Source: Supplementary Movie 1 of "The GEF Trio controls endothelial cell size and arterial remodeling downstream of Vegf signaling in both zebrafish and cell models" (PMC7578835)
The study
The authors ask what sets the diameter of growing arteries. They alter Vegf signalling in the trunk of living zebrafish embryos, partly by making muscle overproduce the Vegf-family ligand Plgf, and examine the vessels and the endothelial cells that line them.

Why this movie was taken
It is the wild-type reference for judging blood perfusion in the trunk, to be compared with a similar movie of a Plgf-overproducing embryo. The embryo is untreated and 2 days old (2 dpf). This is a single greyscale transmitted-light view with no fluorescent marker; red blood cells are seen by their own contrast. It shows one sagittal plane. Anterior is left, dorsal is up. Printed labels are DA (dorsal aorta), aISV (arterial intersegmental vessel) and vISV (the venous counterpart). Given as 25 frames/s; the methods state 40 ms exposure. The file has 100 frames, with no clock. Scale bar 50 µm.

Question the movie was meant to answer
What do red blood cells do in the labelled trunk vessels of a normal embryo: do they move, where, in which direction and how are they spaced?

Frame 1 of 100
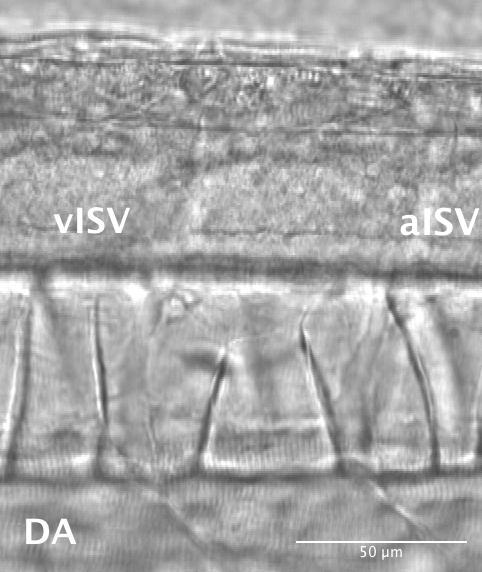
The trunk of this 2-day-old zebrafish carries a simple circulation loop: the heart drives blood tailward through the dorsal aorta, arterial intersegmental vessels normally carry some of it dorsally between the somites, and venous ones return it ventrally to the posterior cardinal vein. In other work at this stage, these intersegmental vessels are only about 6 µm wide (PMC10721208), and red cells must deform to squeeze through the finest trunk vessels (PMC5747476). Each vessel's diameter, set by the endothelial cells lining it, therefore strongly affects its resistance and red-cell traffic. This untreated embryo supplies the baseline for asking whether excess muscle Plgf changes that perfusion.

The axial tissues look intact. Large vacuolated cells fill the notochord, their abutting membranes forming the steep partitions across it, while the spinal cord lies dorsally and the aorta runs beneath. Fine cross-striations show ordered sarcomeres in muscle overlapping the light path, and the oblique lines at aortic level are probably somite boundaries.

The aorta holds only soft, ill-defined mottling, perhaps red cells smeared by movement during the 40 ms exposure, though overlying muscle also contributes. A faint pale body of red-cell size lies at spinal cord height, close to the dorsal course expected of the arterial intersegmental vessel, and a vaguer dark one lies low beside the notochord on the venous side. One frame cannot show whether either is moving.

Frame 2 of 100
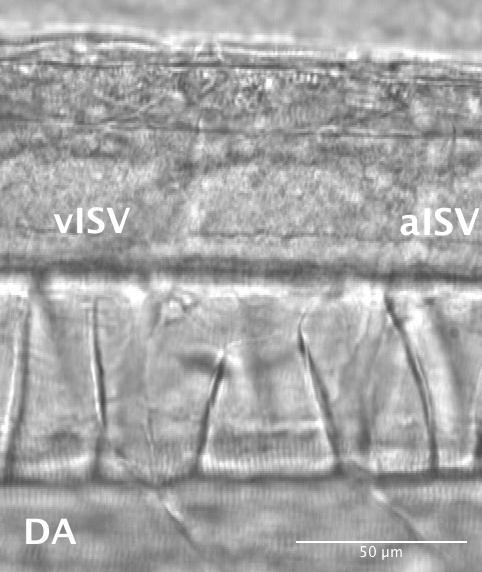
Blood in the dorsal aorta is moving tailward. Over one frame, 40 ms, the soft mottling at aortic level shifts posteriorly by about 8 µm, roughly 200 µm/s, while the notochord partitions and muscle striations keep their pattern. A cell at this speed smears over more than its own length during one exposure, which explains why the aorta shows patches rather than cells.

Both intersegmental vessels also appear to be perfused, in opposite directions. The pale body on the arterial side advances dorsally by about 4 µm, around 100 µm/s, and the vague dark body on the venous side moves ventrally by several micrometres. These are what an artery fed by the aorta and a vein draining away from the back should do, although a single step of each is thin evidence.

The whole trunk, skin included, also shifts ventrally by about 0.6 µm. Both cells move much further than this, so the jolt does not account for them; its cause is not visible.

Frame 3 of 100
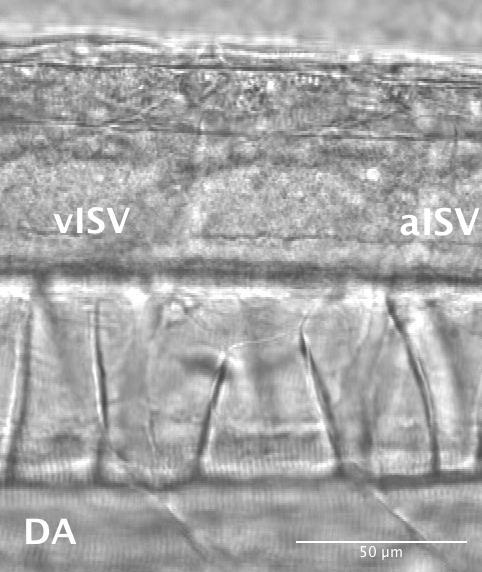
Blood in the dorsal aorta accelerates: its patches now shift tailward at about 450 µm/s or more, over twice the speed 40 ms earlier, and they fade into more even mottling. A faster cell smears over a longer stretch in one exposure, so the smoothing and the higher speed agree. This is probably the start of the pulse from a ventricular beat.

The refractile spot that stands out at spinal cord height is a red blood cell in the upper arterial intersegmental vessel. It is the pale body of the two previous frames, now a further 4 µm or so along the vessel, so the cell has made two dorsal steps in succession at about 100 µm/s. The venous cell also continues ventrally and is nearly at the level of the aorta.

The trunk moves ventrally by another 0.6 µm as a unit, and outlines sharpen throughout. Skin, spinal cord and notochord shift equally, so this is a jolt of the whole embryo or the stage rather than a response of one tissue, and it does not explain the cells' longer paths.

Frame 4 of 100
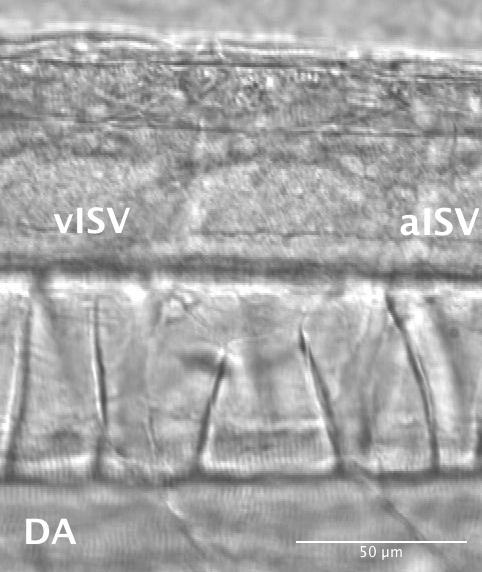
The red cell in the upper arterial intersegmental vessel speeds up: it advances about 7 µm in this frame, near 175 µm/s, against about 100 µm/s before, and appears as a pale oval drawn out along its path. The refractile spot has therefore not vanished but moved on and smeared. The vessel bends anteriorly here, so the cell is now heading both dorsally and toward the head, as expected if it is about to join the dorsal longitudinal vessel.

Aortic blood is in its fast phase, at 500 µm/s or more, and its texture stays soft and lengthwise. The small vessel's cell accelerated just after the aorta did, which suggests that the pressure pulse reaches the intersegmental vessel within a frame or two.

The trunk jumps back dorsally by up to about a micrometre, and not equally at all levels. A reversal within 40 ms that differs along the image suits vibration during image capture or a faint twitch; nothing here ties it to the heartbeat.

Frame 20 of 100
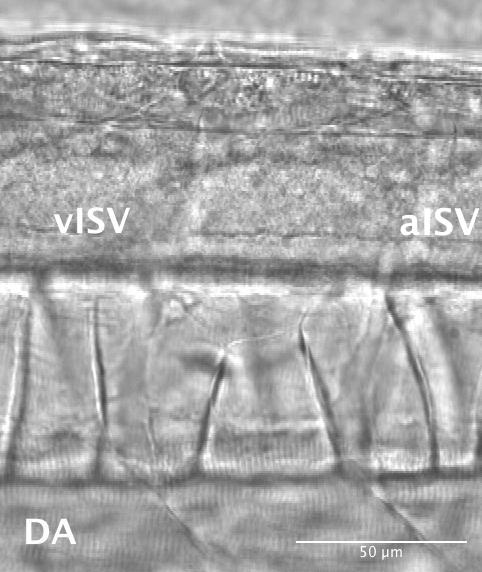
Red blood cells are travelling the whole local loop: up the arterial intersegmental vessel, along the dorsal longitudinal connection and down the venous vessel. The cell seen in the upper artery in frames 1 to 4 ran anteriorly along the dorsal connection, turned ventrally about 0.45 s into the movie, and is now descending past the dorsal edge of the notochord on the venous side. It turned from pale to dark on the way, probably because it crossed the focal plane.

A second cell entered the arterial vessel from the aorta. It lingered at the vessel's base for about four frames, then shot dorsally at up to about 290 µm/s, and is the pale, elongated body now crossing the dorsal edge of the notochord below the aISV label. It is slowing again, to about 140 µm/s, and smear during the exposure accounts for much of its length. Another cell approaches the upper artery from the posterior side through a dorsal channel.

The aorta passed from a slow phase, about 130 µm/s, into a fast one and is slowing again. The waiting cell left just as that fast phase began. The trunk's frame-to-frame jolts had stopped by about frame 11, while the pulses continued, so the two are not linked.

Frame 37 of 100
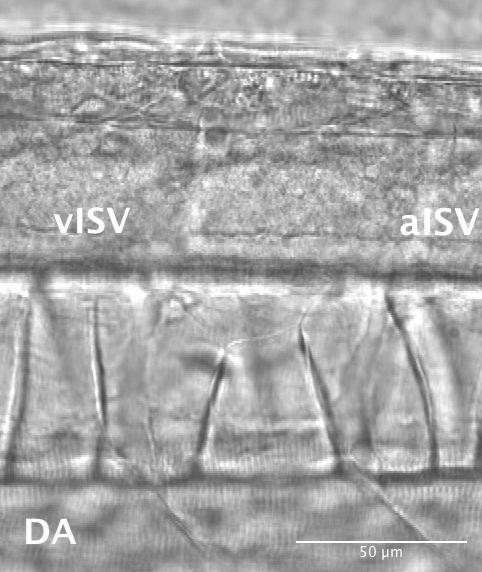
The arterial intersegmental vessel takes in another red blood cell while earlier ones complete its loop. A rounded body appears at the ventral edge of the notochord, where the vessel leaves the aorta, and it sits there almost still.

The cell seen below the aISV label in frame 20 climbed to the top of the vessel, ran anteriorly along the dorsal connection and is now the dark round body near the dorsal margin of the spinal cord, starting down the venous vessel. The cell that joined from the posterior side stayed ahead of it and is already descending toward the notochord. The first cell has left the bottom of the venous vessel.

The pale outlined oval farther anterior is a different cell. It entered the scene along the dorsal connection and moves posteriorly, opposite to the others, so red cells approach the venous vessel from both sides.

The aorta went through a fast phase around frames 27 to 29 and is now slow, about 110 µm/s, so individual patches are coarse and contrasted. The cells at the dorsal margin have slowed as well, to about 40 to 60 µm/s, which fits the trough between two pulses rather than obstruction.

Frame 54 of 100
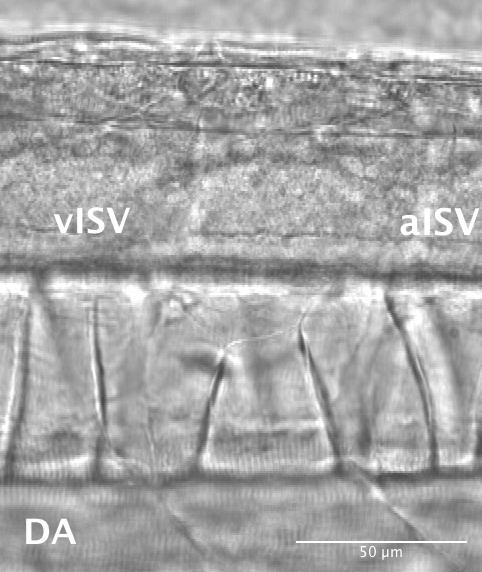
Three red cells now occupy the arterial intersegmental vessel at once, though still one behind another. The cell waiting at the base in frame 37 left as the aorta's next fast phase began, and a second followed within about two frames; the pair has climbed to the top of the vessel, 10 to 20 µm apart. A third entered about 80 ms ago, travelling at 300 to 400 µm/s, and is already near the dorsal edge of the notochord. Spacing is thus irregular, with close pairs as well as long gaps.

The venous vessel carries cells the other way. The two that were near its top or descending in frame 37 have run down beside the notochord to aortic level. The oval cell that came from the anterior side has turned ventrally too and is following a closely parallel course in different focus, perhaps a neighbouring venous vessel on the other side of the trunk.

The aorta completed a full slow phase around frames 46 to 48 and a fast one around frames 50 to 53, and is now slowing from it, at about 350 µm/s. Its smooth, lengthwise streaks are the smear left by fast cells, since the overlying muscle striations stay visible.

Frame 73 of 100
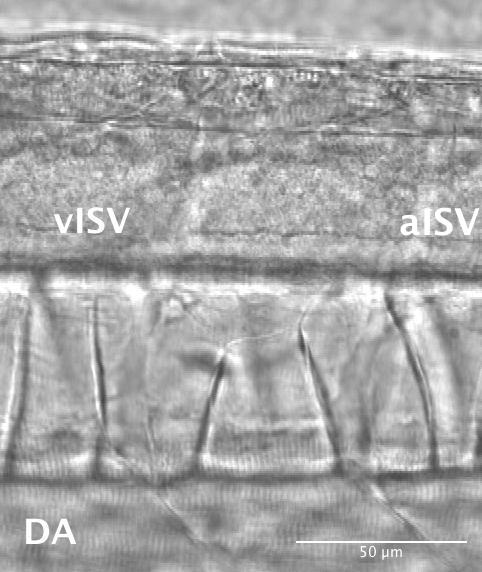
The arterial intersegmental vessel carries a fresh red cell dorsally while the previous ones drain ventrally through the venous vessel. The new cell left the aorta at about frame 67 and has climbed steadily since, roughly 5 µm per frame over the last three frames, or 125 µm/s. It is now the pale elongation in the upper notochord region, and the vessel behind it is empty.

The cell that had just entered in frame 54 has passed through the upper artery and dorsal connection and has begun to descend on the venous side. The close pair ahead of it kept together through the connection and has gone down beside the notochord, reaching its ventral edge. The cell from the anterior side has also descended to that level along its parallel course. Red cells can thus enter and leave this segment without piling up.

The aorta slowed around frames 58 to 60, surged around frames 63 to 65 and slowed again to about 130 µm/s by frames 71 to 72; the coarse patches now mark the end of that slow phase. The new cell entered after the surge had passed its peak, unlike the earlier ones, so a pulse helps entry but is not strictly required at that moment.

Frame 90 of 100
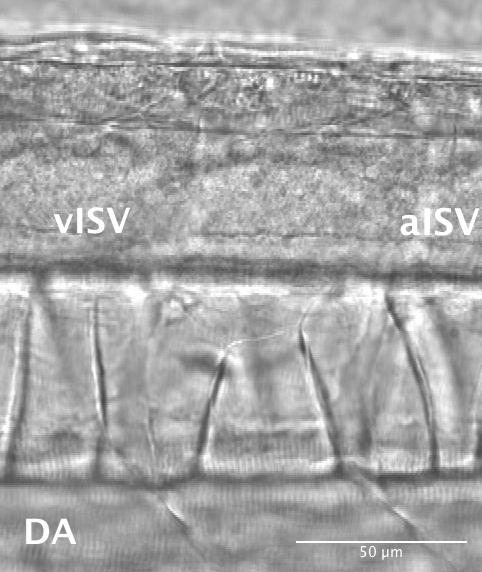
The arterial intersegmental vessel has emptied of red cells, while the cell it delivered is now rushing down the venous vessel. That cell was carried up through the spinal cord region at about 300 µm/s around frame 76, slowed to about 75 µm/s near the dorsal margin, crossed the dorsal connection, and turned ventrally near frame 88. The body seen near the dorsal margin in frame 88 is this cell; it now appears as a dark streak, drawn out by its speed. The cell before it has already left the bottom of the venous vessel.

No new cell has entered from the aorta since frame 67, about 0.9 s or nearly two pulses, so entry does not follow every beat. The faint paired walls beside the notochord remain open, and plasma can flow unseen, so this is a gap in red cells and not evidence of stopped flow.

The aorta went through a fast phase around frames 74 to 77, a slow one near frames 83 to 84, at about 115 µm/s, and another fast one peaking at frames 87 to 89. It is now easing from that peak, at about 360 µm/s. Cells in the small vessels speed up and slow down with it.

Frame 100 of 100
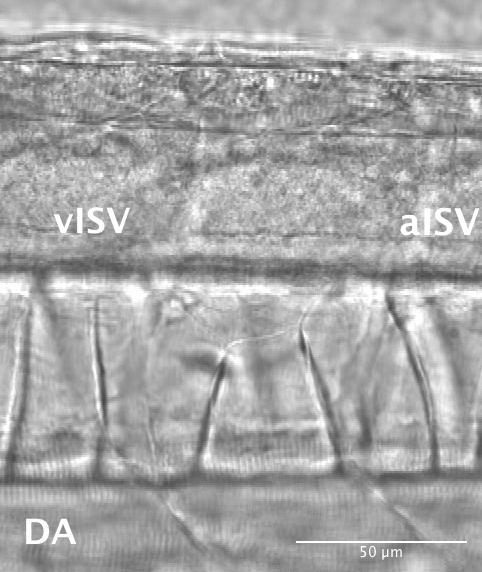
The arterial intersegmental vessel takes in another red blood cell, and the next aortic pulse launches it. A rounded cell about 6 µm across sits at the vessel's base, beside the ventral edge of the notochord, and creeps dorsally by only about 3 µm between frames 97 and 99, around 40 µm/s. In the last frame it lies about 8 µm further up, near 200 µm/s, faint and drawn out, so it has not vanished but accelerated.

The aorta explains the timing. It was in its slow phase, about 130 µm/s, as the cell reached the base, and surged to 500 µm/s or more over the last two frames, turning its coarse patches smooth. The cell that entered at about frame 14 waited and left in the same way.

On the venous side, the cell that turned ventrally near frame 88 runs down beside the notochord, toward aortic level. Another cell approaches the top of the arterial vessel from the posterior side through the dorsal channel.

Overall, blood goes tailward in the aorta, dorsally in the arterial vessel and ventrally in the venous one. Red cells follow one another in single file, irregularly spaced and in step with the pulse.

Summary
The heart drives blood tailward through the dorsal aorta in regular pulses, and red cells leave it one behind another up the arterial intersegmental vessel, cross a dorsal connection toward the head and return ventrally through the venous vessel. Aortic speed cycles between about 110 to 150 µm/s and 500 µm/s or more, with a period of 0.48 s (about 125 beats per minute) throughout the 4 s. Its texture is coarse when cells are slow and smooth when they are fast and smeared.

At the start one cell is already high in the arterial vessel; it turns down the venous vessel at about 0.45 s and leaves its lower end near 1.1 s. Six more enter the arterial vessel from the aorta, at about 0.5, 1.5, 1.6, 2.1, 2.7 and 3.9 s. The first five are followed through the dorsal connection onto the venous side, and completed trips take about 1.4 to 1.6 s. One cell joins the upper artery from the posterior side, and one arrives along the dorsal connection from the anterior side, moving posteriorly. Small whole-field jolts in the first 0.4 s alternate faster than the heartbeat and are probably vibration. Notochord and muscle stay intact.

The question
The movie answers this. Red cells move in all three labelled vessels: tailward in the aorta, dorsally in the arterial vessel and ventrally in the venous vessel. Their median speed is about 140 µm/s in the arterial vessel and 160 µm/s in the venous one. They travel in single file but unevenly: two entered within about 0.1 s and stayed mostly 10 to 20 µm apart, up to three occupied the arterial vessel together, and no cell entered for about 1.3 s before the last one. Aortic cells were not counted or spaced individually, because smear and overlap hide them. Cells in the dorsal connection are faint for a few frames as they cross the focal plane, so identity there rests on matching timing, which held for all seven cells that crossed it from the arterial side. The anterior cell descends on a closely parallel course that may be a second venous vessel. Where venous blood drains is outside the view.

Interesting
The aortic pulse sets the pace in the small vessels. Arterial-vessel cells average about 230 µm/s around and just after the aortic peak and 80 to 100 µm/s in the trough; venous cells swing less, from about 220 to 130 µm/s, as if the pulse is damped on the way. Five of six cells left the base within about 0.13 s of the start of a fast phase, and some visibly waited there first, but one entered later and several beats brought none. Confidence is high for the pulsing and moderate for gated entry, with six cells. Imaging labelled red cells together with the heart for many beats would test it.

Cells in the arterial vessel look elongated mainly when fast. Slow ones are nearly round even high in the vessel, and length rises with speed, so exposure smear explains much of the stretching and squeezing by the lumen is not shown here. Confidence is moderate. Exposures of a few milliseconds with labelled endothelium would separate the two.

The dorsal connection feeds the venous side from both directions, and cells slow there between pulses without stopping. Opposing inflows meeting at a venous outlet may fix which way each stretch flows. Confidence is low to moderate, because only one cell came from the anterior side. Blocking one neighbouring intersegmental vessel while tracking cells in three dimensions would test it.

